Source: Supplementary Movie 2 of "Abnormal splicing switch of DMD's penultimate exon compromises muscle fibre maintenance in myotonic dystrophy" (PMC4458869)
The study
The authors ask what the developmental splicing switch of exon 78, the next-to-last exon of the dystrophin gene, does in skeletal muscle. Skipping this exon gives dystrophin a different C-terminal tail (31 amino acids, the embryonic form, instead of 13). They test this in human muscle cells, mice and zebrafish.

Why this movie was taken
It is part of a touch-evoked escape test comparing control embryos with embryos given two doses of an antisense morpholino that forces skipping of dmd exon 78. This embryo received the lower dose (0.1 mM), injected at the 1-4 cell stage. Tests were done at 48 hours post-fertilization by touching the tail lightly with a pincer; fish that did not escape were touched 3-4 times. Single panel, no fluorescent marker described. The caption gives 1 image per 0.2 s, but whether this applies to every frame of the file is unsure. No clock or scale bar is visible in the frames supplied.

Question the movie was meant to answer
How does the embryo move, if at all, when its tail is touched?

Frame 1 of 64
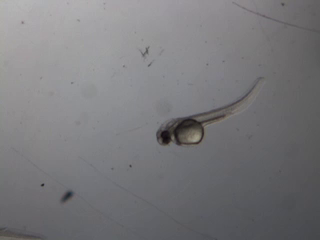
This 48-hour zebrafish embryo, injected with the lower morpholino dose, is at rest on its side, with a pigmented eye, a large yolk and its extension, and a trunk and tail whose segmental muscle does the swimming. The tail sweeps toward the dorsal side, whereas an embryo of this age normally has a nearly straight axis. One frame cannot tell a fixed curvature from a held contraction, so whether the bend persists will matter.

In normal embryos, touch on the tail excites Rohon-Beard sensory neurons. Hindbrain and spinal circuits then drive motor neurons, and the myotomes contract on one side and then alternate, giving a fast bend followed by swimming within a fraction of a second. Dystrophin supports this by linking actin inside each fibre to dystroglycan and the matrix, and in zebrafish it concentrates at the myosepta, where fibres pull on their attachments. Embryos lacking it lose fibre anchorage.

Here dystrophin should still be made, but with the embryonic 31-residue tail. The test therefore asks whether this muscle can still turn a touch into escape. The curved axis may reflect uneven or poorly organised muscle, but notochord defects or morpholino toxicity could also cause it. No touch is visible yet.

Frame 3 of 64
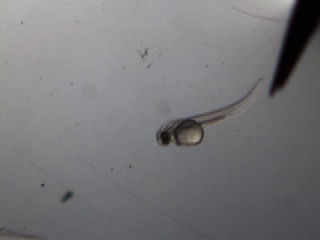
The embryo stays at rest as the pincer comes close to its tail, so its escape circuit has probably not been triggered yet. The tip is now just beyond the caudal fin on the ventral side, but a gap still seems to separate them. Rohon-Beard endings in the skin respond to direct mechanical contact. The water pushed by the approaching tool could in principle stimulate hair cells of the young lateral line, but no movement follows, and this stillness cannot yet be counted as a failed response.

The dorsal tail bend keeps the same shape throughout, about 0.4 s if the stated rate holds. Normal embryonic twitches relax within a fraction of a second, so a passing contraction is now unlikely and a fixed body curvature more likely, although a sustained contracture remains possible. This pose is the baseline for judging whether the myotomes bend the trunk once the tail is touched.

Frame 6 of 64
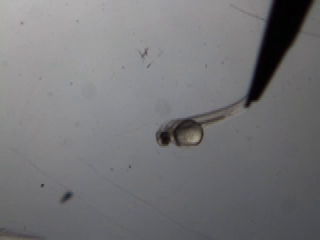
The touch test is probably starting, because the pincer tip, after passing along the ventral side of the tail, now overlaps the caudal region. This flat view cannot show whether it presses the skin or only lies above it. If there is contact, Rohon-Beard endings in the tail skin should now be firing and passing the signal to spinal and hindbrain circuits.

No motor response is visible yet. The head, yolk and trunk stay in place, and the exposed part of the tail keeps its earlier curve, although the pincer hides the tip and could mask a small flick there. Normal embryos usually begin to bend within tens of milliseconds of an effective touch, but contact could have come just before this image, so the stillness does not yet show weak muscle. If it lasts, a light or missed touch, failed sensory or motor signalling, and muscle that cannot contract effectively would all remain possible.

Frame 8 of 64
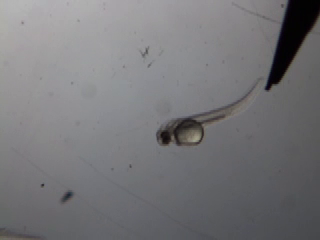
The embryo gives no visible escape to this first pass of the pincer. The tool slides caudally along the tail and lifts clear, and the whole tail comes back into view in the same dorsal curve, with the head and yolk still in place. If the stated rate holds, about 0.4 s has passed, whereas a normal 48-hour embryo has usually bent and begun swimming well within that time. A brief flick could fall between images, but actual swimming would have moved the body.

The tail was not visibly pushed or dragged either, so the touch may have been very light or missed the skin, leaving Rohon-Beard neurons unexcited. This pass therefore cannot separate a weak stimulus from failed sensory or motor signalling, or from myotomes that cannot contract effectively. The unchanged curve, now seen to the tip, further favours a fixed axis defect over a twitch. A firmer, repeated touch would be more telling.

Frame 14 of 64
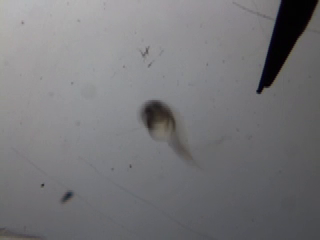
The embryo now answers touch with a fast, whole-body movement, so its path from skin to muscle works at least in part. The pincer stays over the tail tip for several images without a reaction. Then the anterior trunk arches and blurs and the head swings while the yolk is still almost in place. One image later, about 0.2 s if the rate holds, the body has swung round and the tail points a new way. The tail is not dragged along by the tool, so myotomes must be generating the force. Rohon-Beard neurons probably triggered hindbrain and spinal motor circuits, although spontaneous movement cannot be ruled out.

The quiet first pass therefore more likely reflects a weak or missed touch than a lasting failure to sense or contract. Muscle with forced exon 78 skipping can still make a strong bend, but the embryo has mostly turned, moving forward little so far. Sustained, directed swimming remains untested, and blur hides whether the tail's curve persists.

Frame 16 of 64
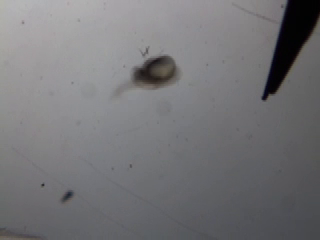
The embryo keeps driving its muscles after its tail has left the pincer, which stays almost where it was, so its motor circuits are now sustaining a bout of movement rather than a single reflex bend. The tail sweeps fast enough to smear into a broad fan behind the yolk while the head turns, and by the next image the body has reoriented again, with the tail pointing roughly a third of a turn away. Repeated motor neuron firing and myotome contraction probably underlie this, but left-right alternation cannot be resolved at this frame rate.

The output goes largely into turning: the yolk ends up only about half a body length away after two images, about 0.4 s if the rate holds, whereas the control embryo filmed in this study darts almost straight and is out of view two images after it starts to move. The resting tail curve could steer each stroke into a rotation, and uneven force from poorly anchored fibres could add to it. Both are guesses, since blur hides the tail's shape and leaves the head's final position uncertain.

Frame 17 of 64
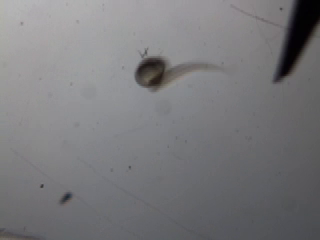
The embryo is still swimming but is spinning almost in place. In one image, about 0.2 s if the rate holds, the tail moves to the opposite side of the yolk, roughly a half-turn, while the yolk shifts only a small fraction of a body length. The pincer is well clear, so the embryo's own myotomes are probably powering this. Water drag stops an animal this small soon after its muscles stop, so motor neurons have probably kept firing. The direction and number of turns between images remain unknown.

The tail is sharper now, though its tip still blurs with movement, and it is again arched. The arch seems to bend away from the yolk, as the dorsal curve did at rest, which favours a fixed bend steering each stroke into rotation. An active stroke or a rolled body could look similar, and uneven muscle force remains possible. So far, the muscle generates vigorous movement but little directed escape.

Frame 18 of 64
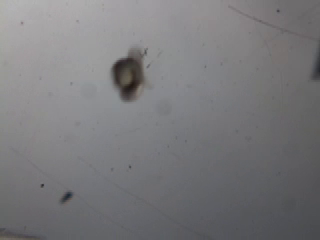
The embryo is still powering its own movement, since its pose changes completely in one image while the pincer withdraws almost out of view. The long, arched tail is gone; only blurred tissue on one side of the yolk and a faint wisp beside it remain, with a darker, rounded mass, probably the head, at the opposite end. The myotomes have probably bent the trunk hard, or are sweeping it too fast to record. A roll that points the tail toward or away from the viewer could look the same, so this is not proof of a tight coil.

The yolk has moved about a fifth of a body length, more than in the previous step but still short for 0.2 s if the rate holds; normal escapes usually cover more. Motor drive and contraction have therefore lasted over several images, which argues against muscle that fails after one twitch. The weakness still looks to be in turning force into directed travel, possibly because of the bent axis, with uneven fibre force also possible.

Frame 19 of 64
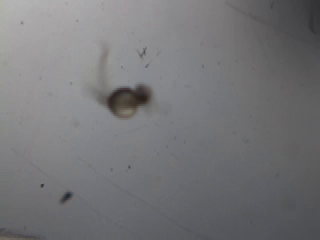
The embryo is still swimming, and its tail muscles are now outpacing the body: the yolk edge is fairly crisp, while the tail smears into a faint fan at its base, with a clearer stretch rising toward the tip. The myotomes are therefore probably still stroking with the pincer withdrawn. The tail's return after one image shows that the compact pose was transient, from a hard bend, a roll or blur, and not a lasting contracture.

The yolk has moved a little over a fifth of a body length toward where the head was pointing, so some thrust becomes forward travel. The head has meanwhile turned by roughly a quarter-turn, if it took the shortest path. Head and tail now both rise away from the yolk, so the tail again bends dorsally as at rest, and the shortest turn is toward that same side. This supports the idea that the resting bend steers each stroke into circling, though an active stroke or uneven fibre force could contribute.

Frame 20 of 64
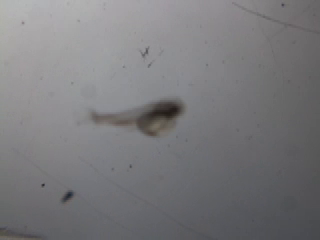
The embryo now turns part of its muscle work into forward travel: the yolk shifts about 0.3 body length, broadly head-first but drifting toward the yolk side, while the head's heading changes only a little. This is the straightest step of the bout so far, though still short of a normal escape if the image took 0.2 s. The head and trunk remain blurred with the pincer away, so motor neurons are probably still driving the myotomes.

The tail, which rose steeply a moment ago, now trails almost straight behind the yolk, with only the tip turned dorsally. Two faint tail traces converge toward the tip, as if the trunk swept through more than one position during the exposure. The axis can therefore open out from its resting curve, probably through muscle action, water drag or both, although an oblique body angle could flatten the curve in this view. Travel improves as the tail straightens, consistent with the bend steering the earlier turns, but one image cannot establish that, and a shift in the balance of left and right strokes could do the same.

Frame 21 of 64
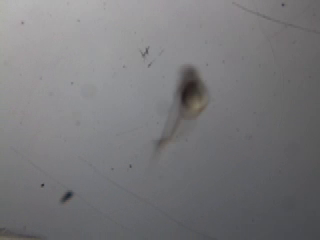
The embryo is travelling and turning in the same interval, so its motor circuits are still driving strong contractions with no new touch visible. The yolk advances a little over a third of a body length. The head also swings by about a fifth of a turn, again away from the yolk side if it took the shortest path. Faint tail traces on either side of a clearer stretch suggest that the myotomes swept the tail through more than one position during the exposure, consistent with repeated strokes but not proof of left-right alternation.

The tail trails fairly straight apart from a bend near its tip, yet the embryo still turns, so a straighter tail does not by itself bring straighter travel. Zebrafish myotomes bend the body mainly left-right, so turning in this view may mean that the embryo has partly rolled, and turns that look dorsal could be lateral strokes seen obliquely. Axis shape, unequal muscle force and a normal turning command all remain possible.

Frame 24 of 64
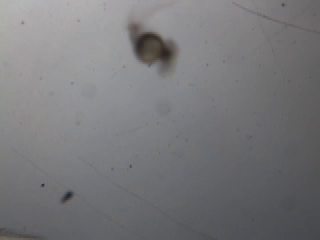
The embryo is still swimming powerfully, but after one good forward step its path closes into a tight loop. The yolk first advances by about 0.4 body length while the tail trails behind. It then moves only about a fifth of a body length per image as the head comes round by roughly two-thirds of a turn in total, taking the shortest path each time. No new touch is visible, so motor neurons and myotomes have probably stayed active for about 2 s if the rate holds, which argues against early fatigue.

The turning sense matches the previous steps, and the tail repeatedly curves toward the inside of the turn, now hooking strongly beyond the yolk. Axis shape may therefore matter, with a persistent bend biasing each stroke. Stronger contraction on one side would look similar, and changing overlap of head and yolk suggests rolling, which hides whether this bend is dorsal or lateral. Contraction is clearly preserved; steering appears poor.

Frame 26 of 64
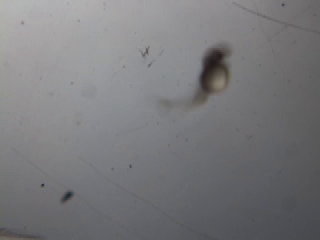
The embryo breaks out of the tight loop into a wider arc, so its myotomes are again producing useful thrust. The yolk moves about a third of a body length in each image, clearly more than during the loop, while the head turns by roughly a third of a turn in total, in the same sense as before. The tail loosens from its strong hook into a shallower curve, and blur along it suggests continued strokes. With no new touch visible, motor neurons have probably kept the bout going for about 2.6 s if the rate holds, still without obvious fatigue.

The yolk stays on the outside of the turn and the tail bends away from it, as at rest, which strengthens the case for a dorsal axis bend steering the fish. But a rigid bend alone should give similarly tight turns, so the varying radius suggests that changing stroke strength, left-right balance or body roll also matters. Travel remains curved, and each step is short beside the control embryo of this study, which covers more than a body length in one image, so both net propulsion and directional control look reduced.

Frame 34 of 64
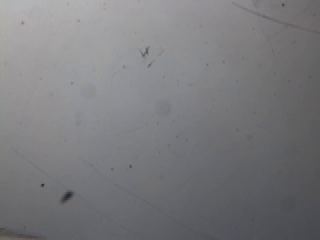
The embryo circles across the edge of view, comes back and then leaves, so its motor circuits are still driving useful thrust about 4 s after the bout began, if the rate holds. First it drives a little over a third of a body length head-first, leaving two bowed tail traces that converge near the tip. This is the best sign so far of alternating strokes from opposing myotomes, though the view is partly oblique and frame blending could superimpose positions.

It then turns back in a very small space. Part of the body stays visible at the edge, heading first along it and then the other way, and the yolk re-enters within about a tenth of a body length of where it was before the turn. The embryo swims off again with its tail sweeping widely. The visible headings fit one full turn in the same sense as before, with little of it hidden. In the sharpest view the tail again rises away from the yolk, supporting a dorsal bend that biases strokes into circling, with unequal muscle force still possible. The final, almost empty view reflects travel, and cannot show whether swimming continues.

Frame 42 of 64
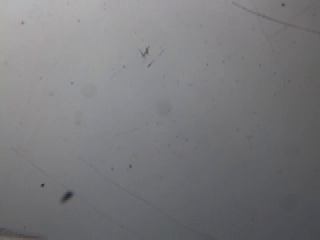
The embryo is still swimming about 5 s after its response began, if the rate holds, so motor drive and muscle contraction are well sustained. It is out of view for only about one image and comes back head-first, already facing the opposite way. A half-turn in roughly 0.6 s matches the circling seen before, so no wall or second touch is needed to explain the return, although either could have acted unseen. It then advances about a quarter of a body length between its two best views and leaves with its tail trailing almost straight.

The tail first lies on the dorsal side, then appears on the yolk side with faint smears between, before trailing straight. Myotomes can therefore probably swing the tail past its resting curve, which supports strokes in both directions, although rolling could change its apparent side. The bend may bias the strokes but does not lock the tail. As it re-enters, the heading turns away from the yolk by roughly a quarter-turn, in the same sense as the earlier loops, so the steering bias persists. The later empty field does not mean the embryo has stopped.

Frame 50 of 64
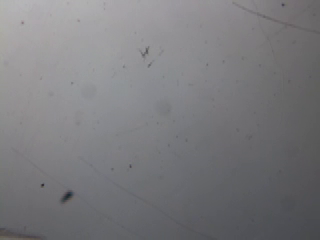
The embryo is probably still swimming just outside the field, about 6 s after its response began if the rate holds. After about 0.6 s with nothing visible, a faint, blurred, curved patch about half a body length long appears at the edge of view in a single image and is gone in the next. It is about as pale as the smeared tail seen as the embryo last left, and much paler than the pincer, so it is probably the embryo sweeping past, but no eye, tail or full contour is clear and a passing shadow cannot be excluded. If it is the embryo, its myotomes were probably still generating thrust, because water drag would soon stop so small a body once contraction ceased.

The field then stays empty for about 1.4 s. The embryo has therefore not circled back fully into view as it did before, but this cannot distinguish continued swimming, turning elsewhere or rest after the bout. The glimpse adds modest support for sustained motor drive and nothing on steering, since neither heading nor tail shape can be read.

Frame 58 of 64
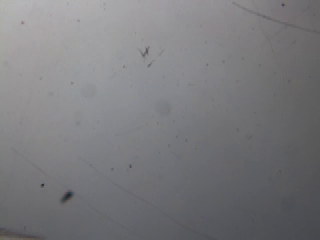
The embryo stays out of view, so nothing can be read directly about its muscle or steering. No head, yolk or tail appears in the roughly 1.6 s covered, if the rate holds, making the absence about 3 s since the uncertain glimpse at the edge. Earlier in the bout its tight circling brought it back within well under a second.

The embryo may have stopped, as escape bouts normally do once hindbrain and spinal drive to the motor neurons fades, or its circling may have drifted or widened beyond the field; the absence cannot tell these apart. A halt would not by itself mean muscle fatigue or fibre damage. The firm evidence remains the earlier part of the movie: after lower-dose exon 78 morpholino, this embryo contracts vigorously and swims for several seconds, but follows a strongly curved path from a bent resting posture.

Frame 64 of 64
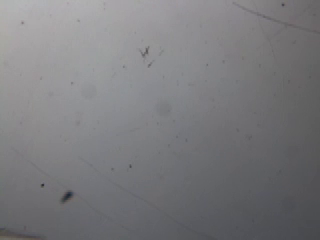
The embryo does not return before the movie ends, about 4.2 s after the uncertain glimpse at the edge if the rate holds, so the end of its bout is never seen. It may be resting once spinal drive to the motor neurons has faded, or still swimming elsewhere.

The visible response still answers the test: after an apparently ineffective first pass, this embryo reacted to touch with vigorous swimming lasting several seconds, along a strongly curved path. Sensory, motor and contractile steps therefore work, and no early fatigue was visible. Posture and steering are clearly abnormal, perhaps because the bent axis, uneven myotome force or both bias its strokes. Net speed also looks low: it never gained more than about 0.4 body length per image, whereas the control embryo of this study left its field almost straight, covering more than a body length in one image. One embryo beside one control cannot tie these defects to the embryonic dystrophin tail rather than morpholino toxicity, nor show whether its fibres are damaged.

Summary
Touch on the tail normally excites Rohon-Beard neurons, which drive hindbrain and spinal motor circuits. Myotomes then contract alternately, and dystrophin helps anchor their fibres at the myosepta (PMC4471274). Times assume 0.2 s per image.

This lower-dose exon 78 morphant rests with its tail curved dorsally (frame 1). It gives no visible response to the first pincer pass, which may have missed the skin (frames 6-8, 1.0-1.4 s). The pincer then rests over the tail tip (frames 9-12), and the trunk bends and swings round (frames 13-14, 2.4-2.6 s). Vigorous swimming continues while the pincer stays in place and after it withdraws (from frame 17). The embryo first spins almost in place, then travels up to about 0.4 body length per image along tight loops and wider arcs (frames 16-27, 3.0-5.2 s). It circles across the edge of view (frames 28-31), leaves (frame 34), returns facing the opposite way (frames 35-38) and leaves again (last seen at frame 39, 7.6 s). After a faint, uncertain glimpse at the edge (frame 43, 8.4 s) it is not seen again, so the end of its swimming is unrecorded.

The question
The embryo moves vigorously: it bends, turns and swims for at least 5 s, but follows a strongly curved, often circling path. Frames 13-14 show the response, frames 16-19 the turning and limited travel, frame 20 a straighter step, frames 21-26 the looping, and frames 27-39 the exits and returns.

The study's control embryo rests straight, darts almost straight when touched and is gone within two images, covering more than a body length in one of them. The higher-dose morphant only wriggles, travels a short way and comes to rest in view. This embryo is intermediate: sensory, motor and contractile functions work at least in part, but net speed and steering look impaired. Stroke alternation is poorly resolved, contact is uncertain, and spontaneous movement cannot be excluded. With one embryo per condition, the posture and steering cannot be attributed to the embryonic dystrophin tail.

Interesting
1. The dorsal tail curve persists at rest, yet the tail can trail nearly straight and probably swing past it (frames 20, 32, 38-39). It may be a compliant bias from muscle tone or the notochord rather than a rigid deformity. The higher-dose embryo also has a dorsally hooked tail and a shorter body, so posture may worsen with dose. The control's trunk is far more pigmented than this embryo's, so developmental delay or general toxicity could contribute. Confidence: moderate for the compliance, low for the cause. Test: stage-match embryos, paralyse them to see whether the curve relaxes, and image fibres and notochord.

2. From frame 18 to frame 38 the head comes round about three full turns in 4 s, all in one sense if it takes the shortest path each time, with the yolk outside wherever it can be judged. The bent axis may steer the strokes, but unequal muscle force or a one-sided motor command could too. Confidence: moderate for the pattern, low for the cause. Test: high-speed imaging from two angles, comparing straight and curved morphants, with mRNA rescue and mismatch controls.

3. The bout lasts at least 5 s. Touch-evoked swimming at two days normally lasts a few seconds (PMC13642170), so this may be near normal, and early motor failure is unlikely. The low net speed could then reflect weak strokes or energy spent on turning. Confidence: low, since frame rate is uncertain and several bouts could be joined. Test: calibrated wide-field, high-speed video with motor nerve recordings.

